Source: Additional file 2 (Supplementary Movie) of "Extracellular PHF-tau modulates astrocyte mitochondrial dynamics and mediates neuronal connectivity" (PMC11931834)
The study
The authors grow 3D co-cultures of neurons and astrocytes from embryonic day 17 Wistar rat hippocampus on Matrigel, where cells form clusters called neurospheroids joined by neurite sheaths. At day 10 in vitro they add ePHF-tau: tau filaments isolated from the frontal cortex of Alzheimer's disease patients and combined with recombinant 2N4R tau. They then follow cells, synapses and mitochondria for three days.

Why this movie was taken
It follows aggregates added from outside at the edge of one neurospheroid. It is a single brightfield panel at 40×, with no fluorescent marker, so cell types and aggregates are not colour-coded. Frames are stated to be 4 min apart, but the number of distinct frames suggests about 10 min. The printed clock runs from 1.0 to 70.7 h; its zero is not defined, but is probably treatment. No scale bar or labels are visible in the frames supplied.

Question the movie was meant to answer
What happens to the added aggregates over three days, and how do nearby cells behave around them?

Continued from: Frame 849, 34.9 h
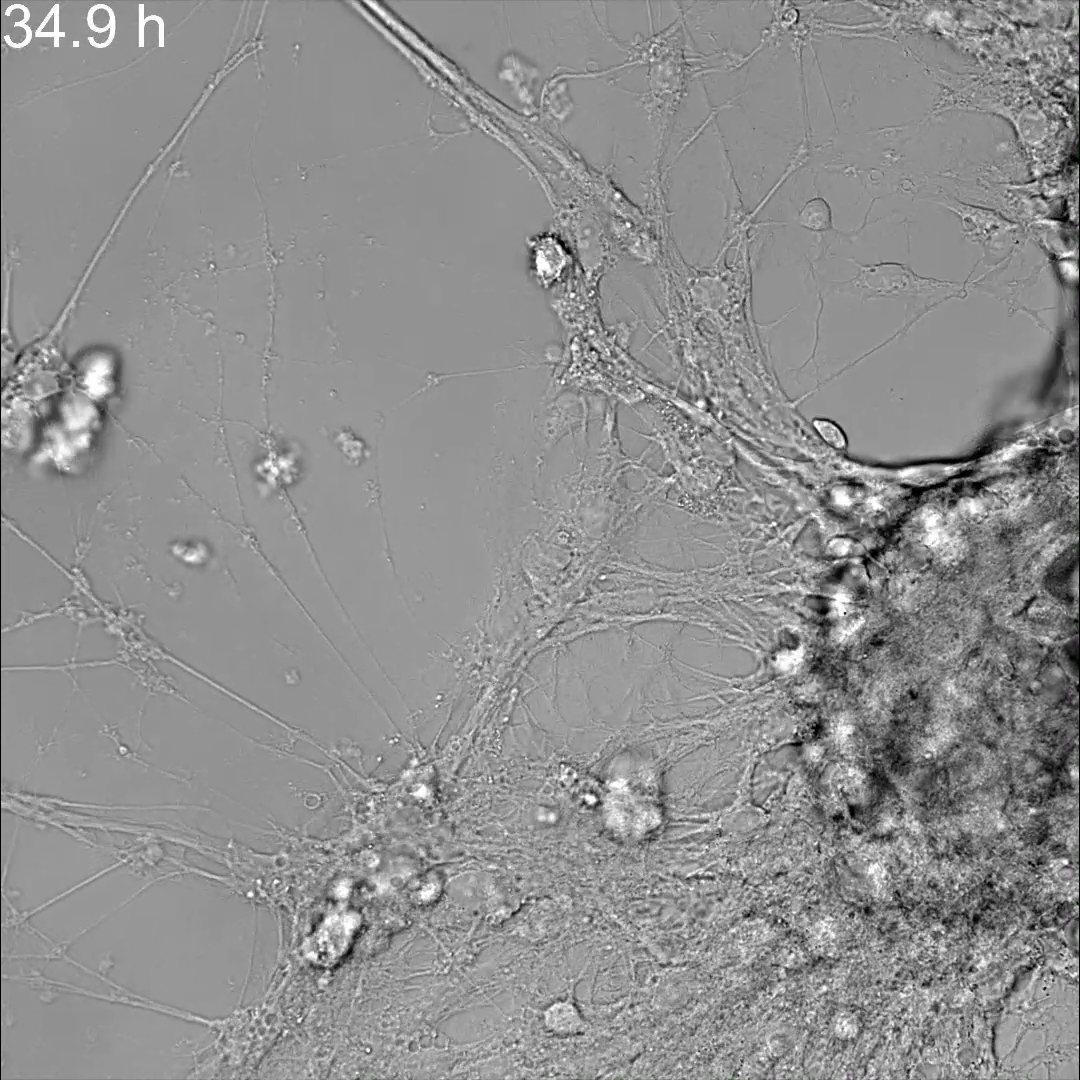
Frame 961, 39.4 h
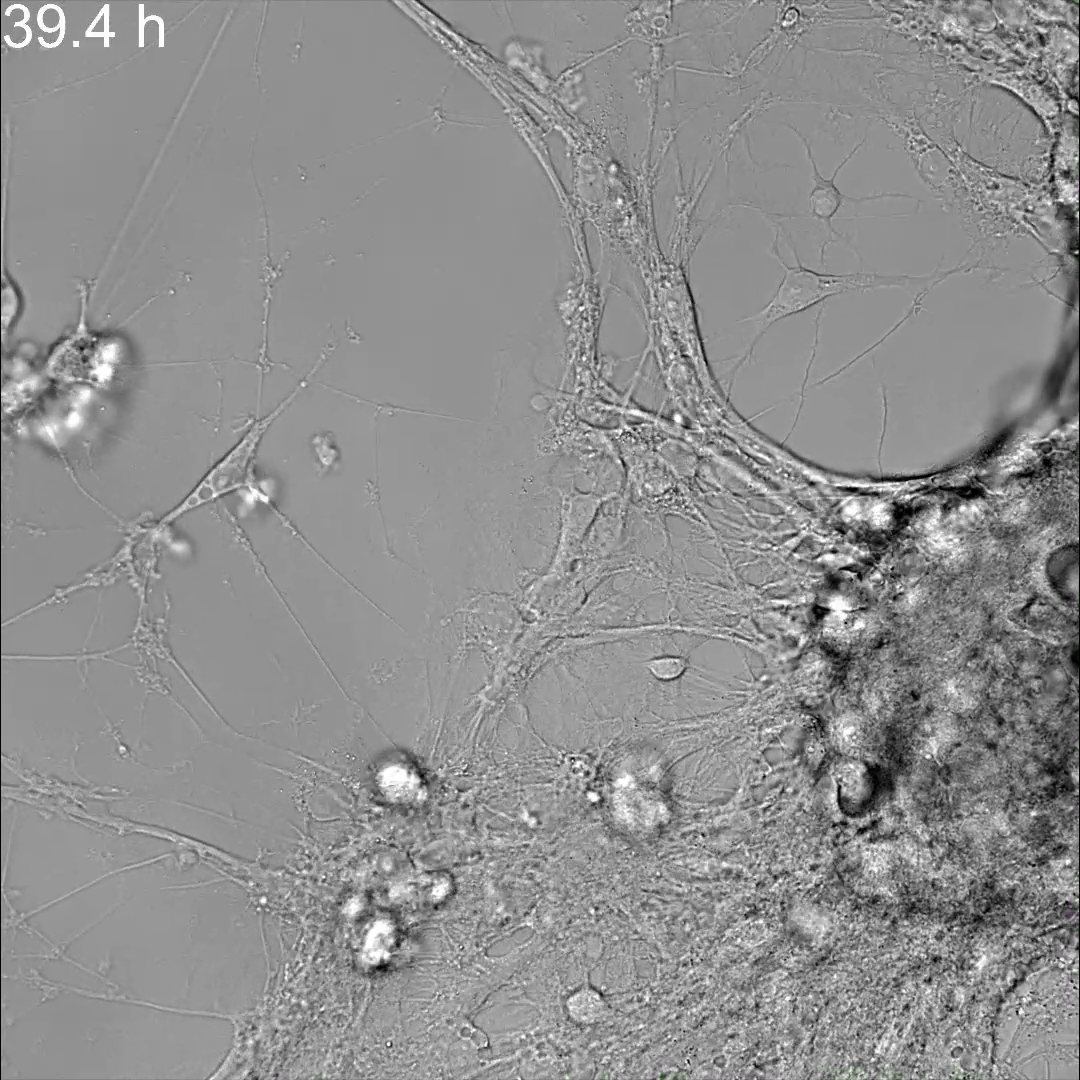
Motile cells are now handling the open-field clumps that had lain still for over a day, and the two cells involved act differently. A refractile, shape-changing foamy cell leaves the sheath by 35.7 h, touches the small clump beside the rosette at 36.0 h and drags it outward by 36.3 h. At 37.6-37.9 h it presses on the rosette-like clump, which shifts and becomes compact, and hauls the small clump back alongside. It then leaves both behind and reaches the junction by 39.4 h. So it grips and moves aggregate without visibly keeping these pieces.

A spindle-shaped cell full of large vacuoles reaches the bead-like clump by 36.3 h, sends a long process toward the rosette by 37.1 h, and lies between them by 39.4 h. The clumps stay visible outside it, so its vacuoles cannot be read as ingested tau.

The neurite tract bends toward the vacuolated cell without wholesale loss. The main sheath stays continuous, but its merged tracts separate again. The gap's margin tightens into a smooth arc, and the process that spanned it no longer clearly reaches that margin, so that connection was probably temporary.

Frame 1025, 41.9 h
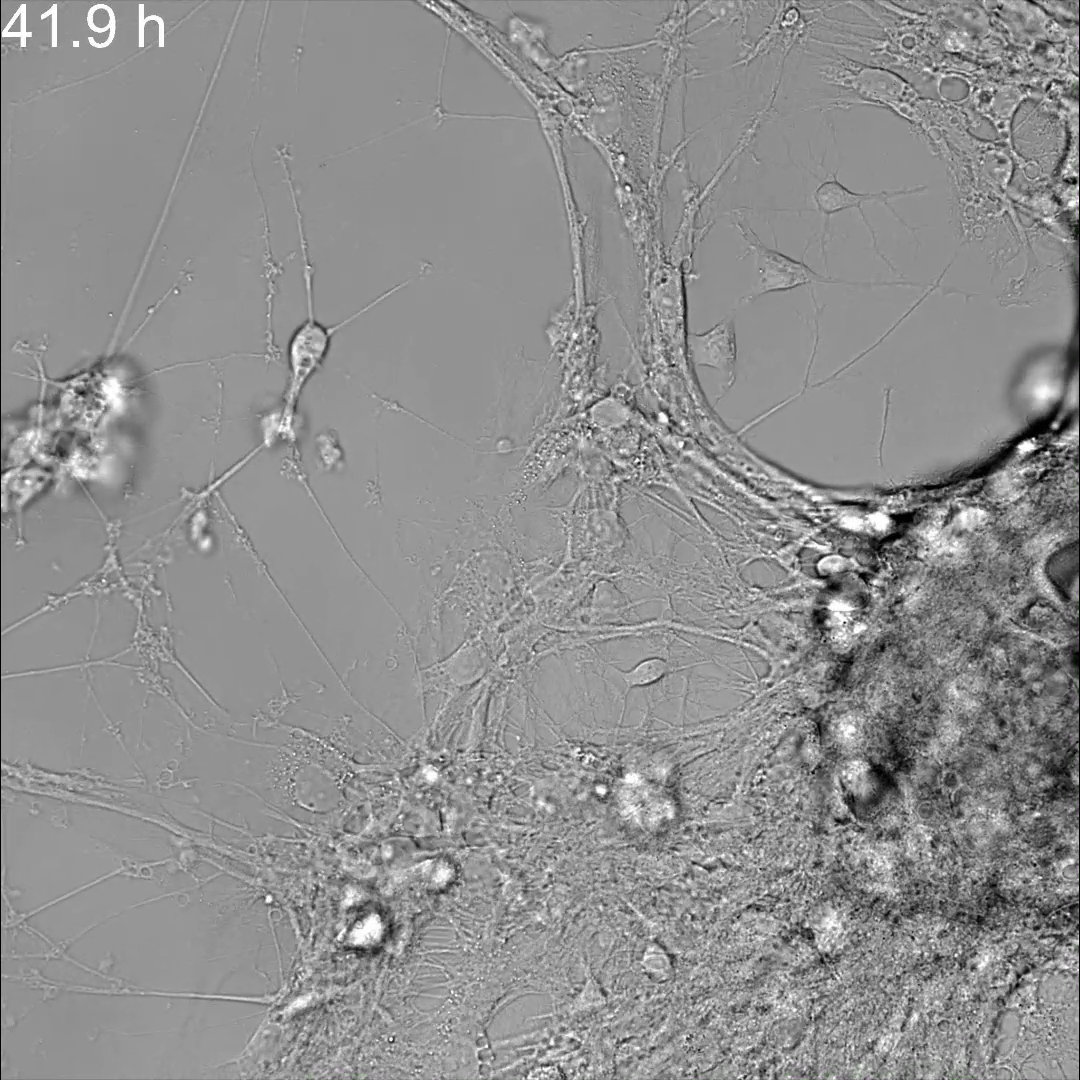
A vacuolated cell is towing aggregate rather than visibly consuming it. It leaves the bead-like and rosette-like clumps by 39.9 h and crawls into the open field, trailing a long, straight process that runs past the rosette toward the bead. By 41.9 h it has retreated partway and rounded, its short neck ending at the rosette, while thin fibres still mark its outer position. The rosette shifts a little along the cell's path, mostly after 41.5 h, so shortening of the tether under actomyosin tension probably pulled it. Both clumps remain outside the cell body. A fine neurite crossing this route can no longer be traced across it, suggesting local dragging or breakage.

At the junction, the foamy cell that had touched the open-field clumps shrinks as a bright body between 39.9 and 40.3 h and is gone by 40.5 h, when a flat, granular cell lies just beside its site. Respreading of a live cell fits; the bright speck left there was present before it arrived, so no aggregate was visibly dropped.

The large clump in the mat and the main sheath persist.

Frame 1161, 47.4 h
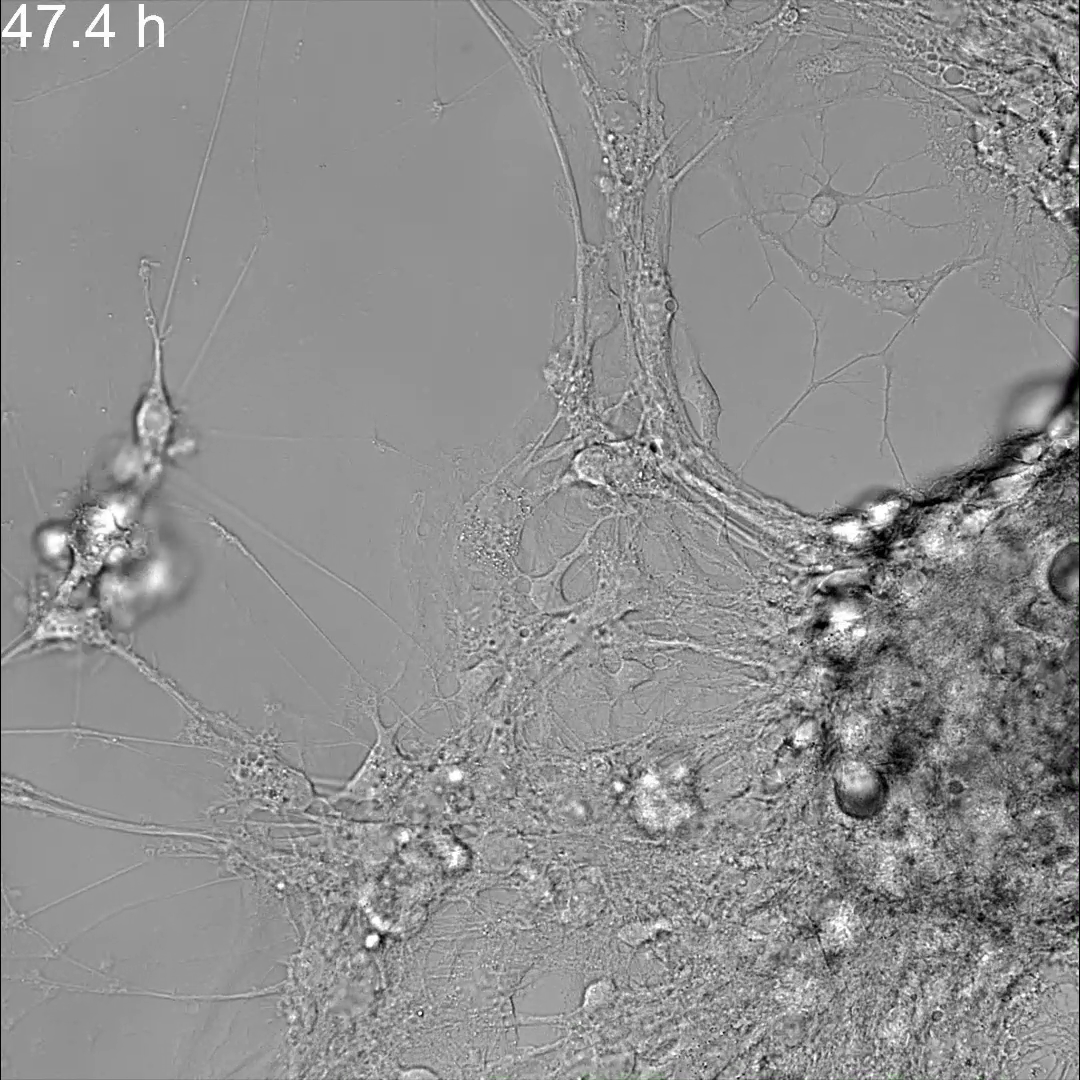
Motile cells and tensioned neurites are concentrating scattered aggregate into one cell-rich node, without visible clearance. The vacuolated cell stays attached to the rosette as both move outward. A thin link to the field-edge cluster is visible at 43.7 h, and by 44.7 h they have joined it. The bead-like clump is swept in too, reaching the cluster at about 43.3-43.7 h. The last small open-field clump is then fetched: the cell's process reaches it by 46.0 h, and by 46.4 h it lies against the cell, where it stays. This is reaching and reeling in by one cell, and the piece remains outside it.

A foamy cell meanwhile crawls over the node's aggregate from 45.6 h, rounds up beside it at 46.4-46.8 h and stretches out again by 47.1 h, so it is alive and handling aggregate rather than dying.

Beaded neurites below the node merge into one tract, which straightens by 46.5 h while the node shifts inward, as adhesion and contraction would produce.

Within the gap, the small cell adds fine branches to its few processes and becomes a many-branched star, so growth continues despite nearby aggregates. The main sheath and the large mat clump persist.

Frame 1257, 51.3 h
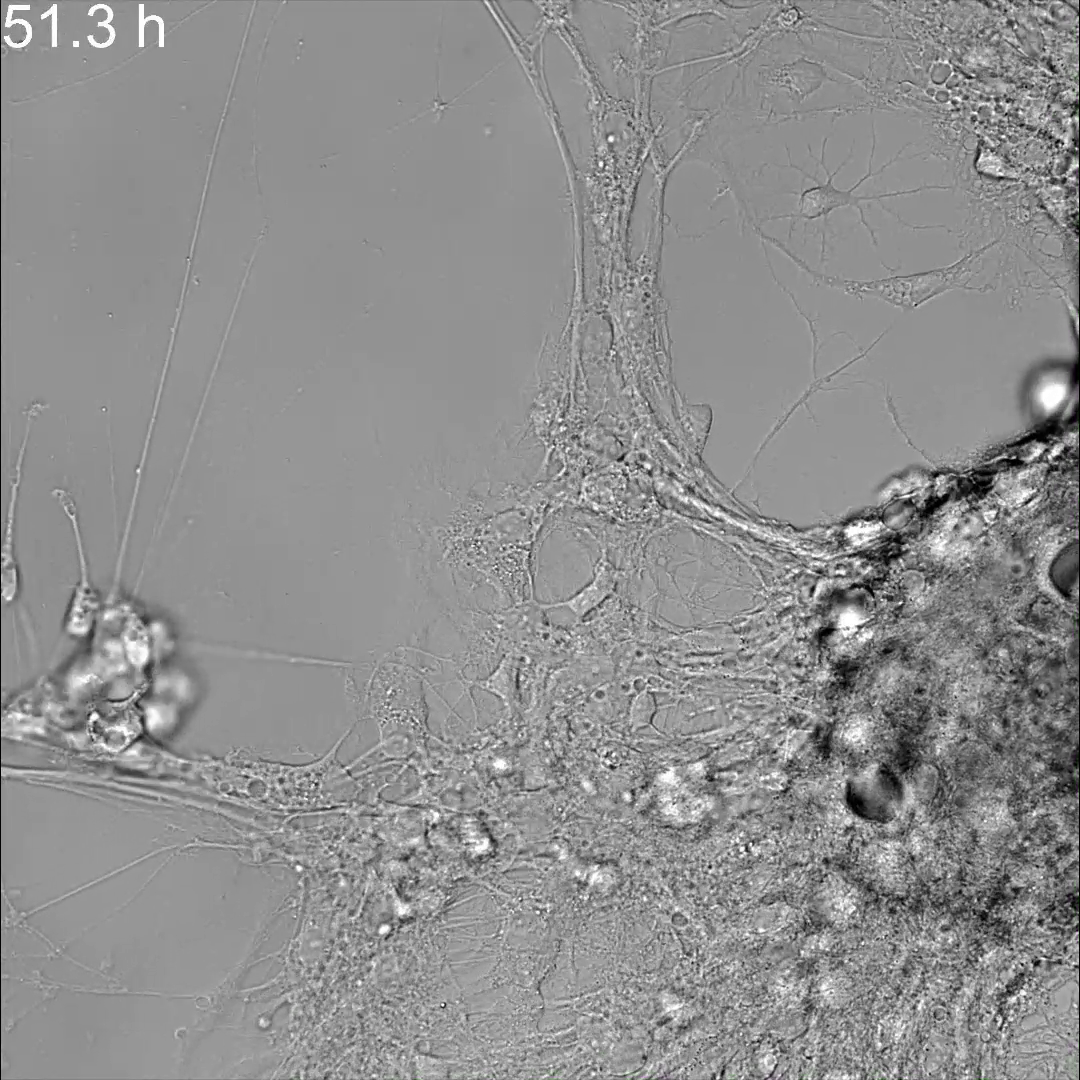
The cells at the outer node are compacting their gathered aggregate into a tight ball. At 47.4 h the lumps form an elongated chain. The vacuolated cell at its far end loses its long process by 48.6 h and draws in, and by 49.9 h the lumps form a mulberry-like cluster, as actomyosin contraction and adhesion would produce. Some lumps may be rounded cells, so packing does not show ingestion.

The node also sinks toward the thick neurite tract below, and its own tract swings almost parallel to it, suggesting tension and zippering. Fine fibres above the node stay straight as they shift with it, so they are probably loaded. A foamy cell spreads along the node's tract by 49.3 h and may help pull.

From 49.9 h a cell at the node extends a process again, so cells touching aggregate remain active. In the gap, the star-shaped cell persists, but one fine branch separates from its neighbours, a local loss that cannot be attributed to tau. The large mat clump remains, so clearance is still not evident.

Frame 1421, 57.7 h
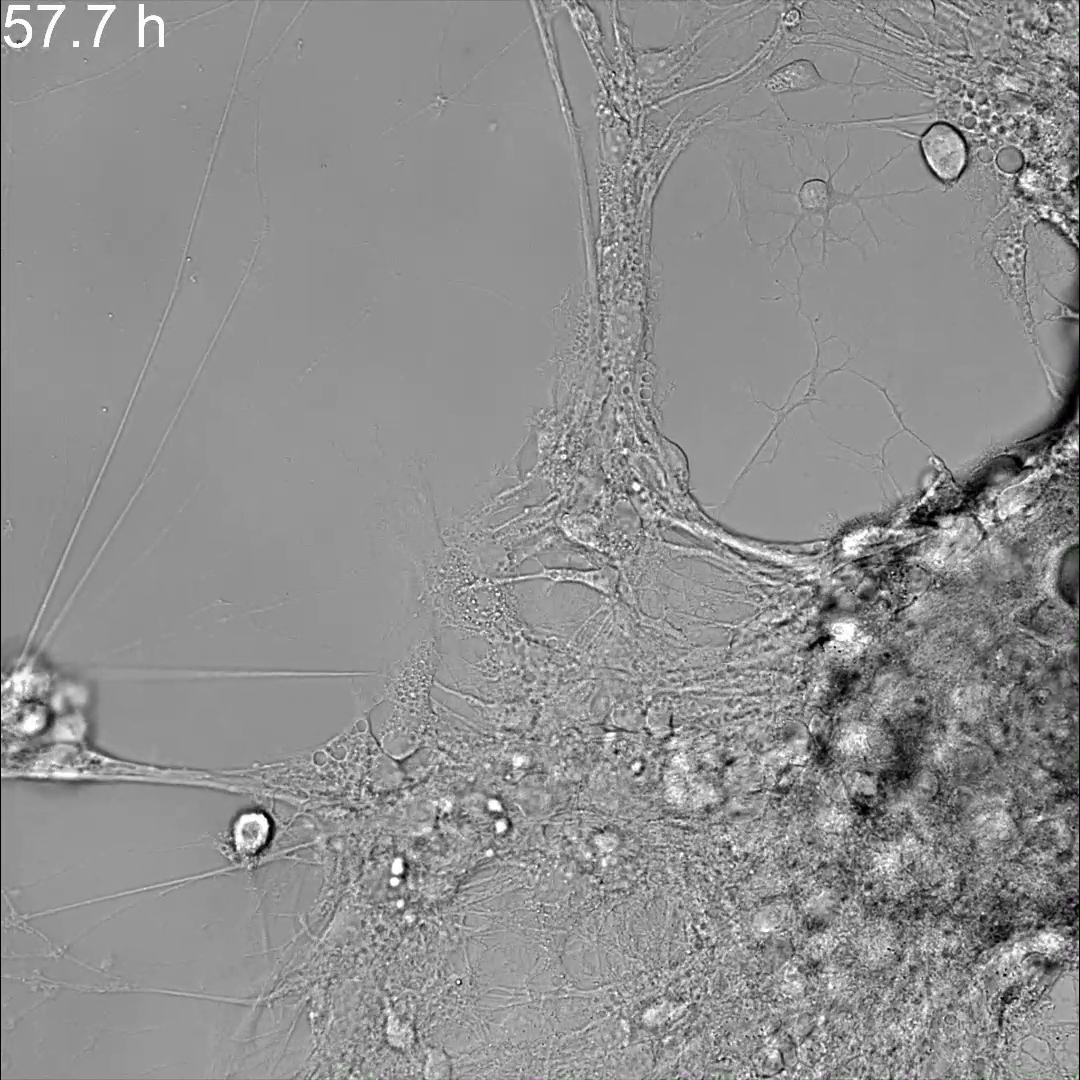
Tension is now pulling the aggregate-bearing node outward, away from the neurospheroid. The node starts moving soon after 52.3 h and partly leaves the field by 57.7 h. The thick tract beneath narrows into one straight cable, and a fine fibre on its inner side lengthens without breaking, so these neurites tolerate the load. The two process-bearing cells beside the node go out of view by 54.5 h, perhaps joining it.

Near the network junction, irregular bright masses give way to rows of small, smooth spheres between about 55.6 and 56.5 h. These could be aggregate broken up or held in vesicles, or droplets from dying cells. The large mat clump persists but is paler, which focus alone could explain.

Two cells crawl in and then round up. One appears near the node at 57.3 h, creeps along the cable by 57.5 h and is a refractile sphere by 57.7 h. The other spreads into the gap at 57.0 h on a stretched tail from the mound, rounds, respreads and rounds again near the upper mound by 57.5 h. Such switching shows that rounding here is mainly part of migration, though division cannot yet be excluded. In the gap, the separated fine branch is rejoined, so the local loss I noted at 51.3 h was reversible.

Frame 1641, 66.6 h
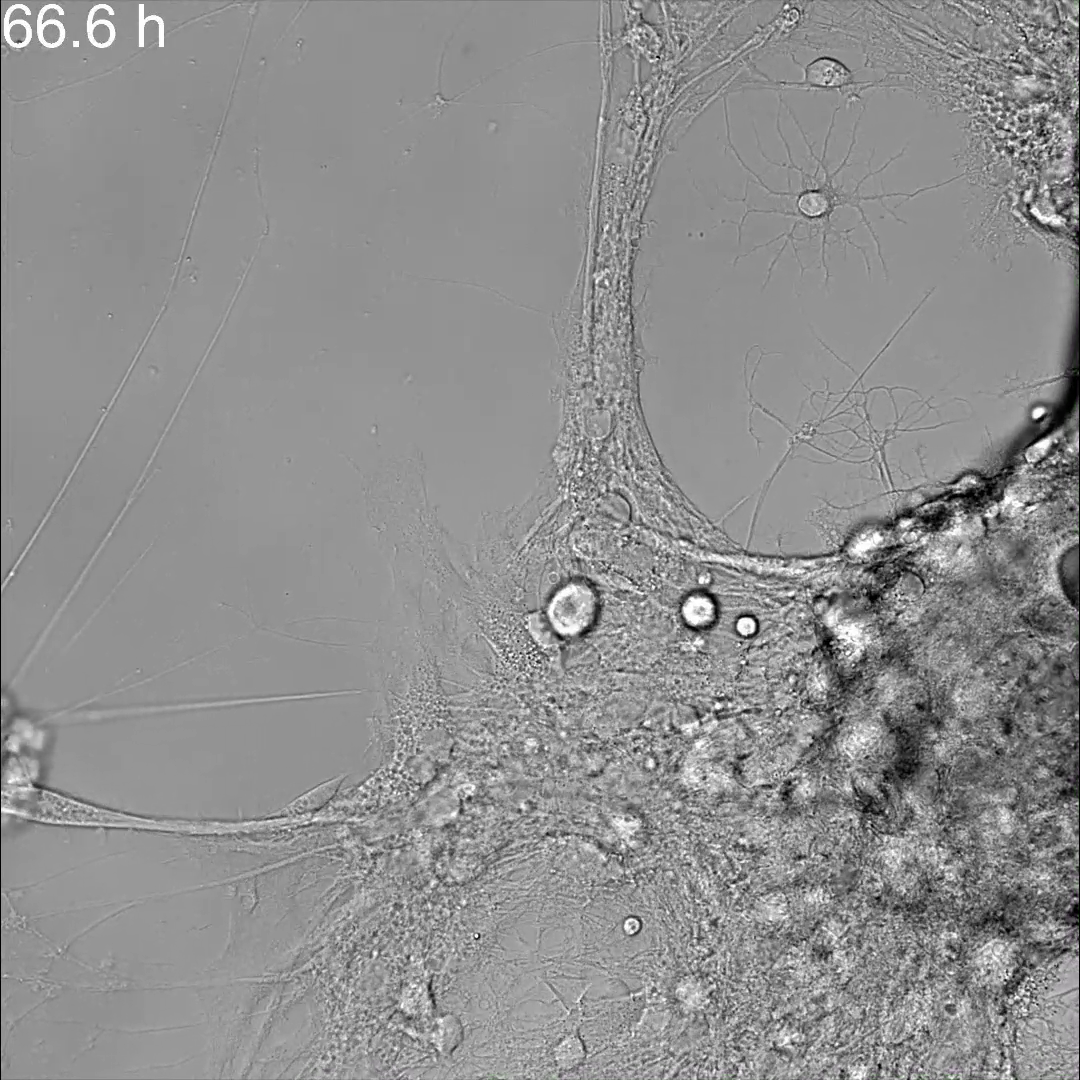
Cells at this edge are now diverging: some round up and recover, while others may die. The refractile cell at the upper mound stays round until about 59.1 h, then throws out a broad lamella at 59.2 h and stretches into a spindle by 59.4 h. It apparently crosses the gap to the neurite bundle by 60.1 h, and a similar cell lies beyond the bundle by 60.6 h. It stayed single, so this was reversible rounding, neither division nor death. By contrast, a bright cell trailing a thin process appears below the gap at 62.1 h, lengthens into a spindle by 62.8 h and by 63.2 h is a smooth sphere beside a smaller one. Both then stay nearly put, suggesting blebbing or fragmentation during death, though unequal division is possible. A larger, vacuolated cell nearby crawls, then rounds by 63.2 h and persists; tau cannot be assigned as the cause.

The small spheres near the junction fade after 62.2 h, through dispersal, uptake or loss of focus. The outer node edges inward, then back out, and its cable curves without breaking. The loose strand zippers onto the upper bundle. In the gap, the star-shaped cell adds radial branches and the lower arbor gains looping ones, although their connection disappears. Growth therefore continues, and the large mat clump remains.

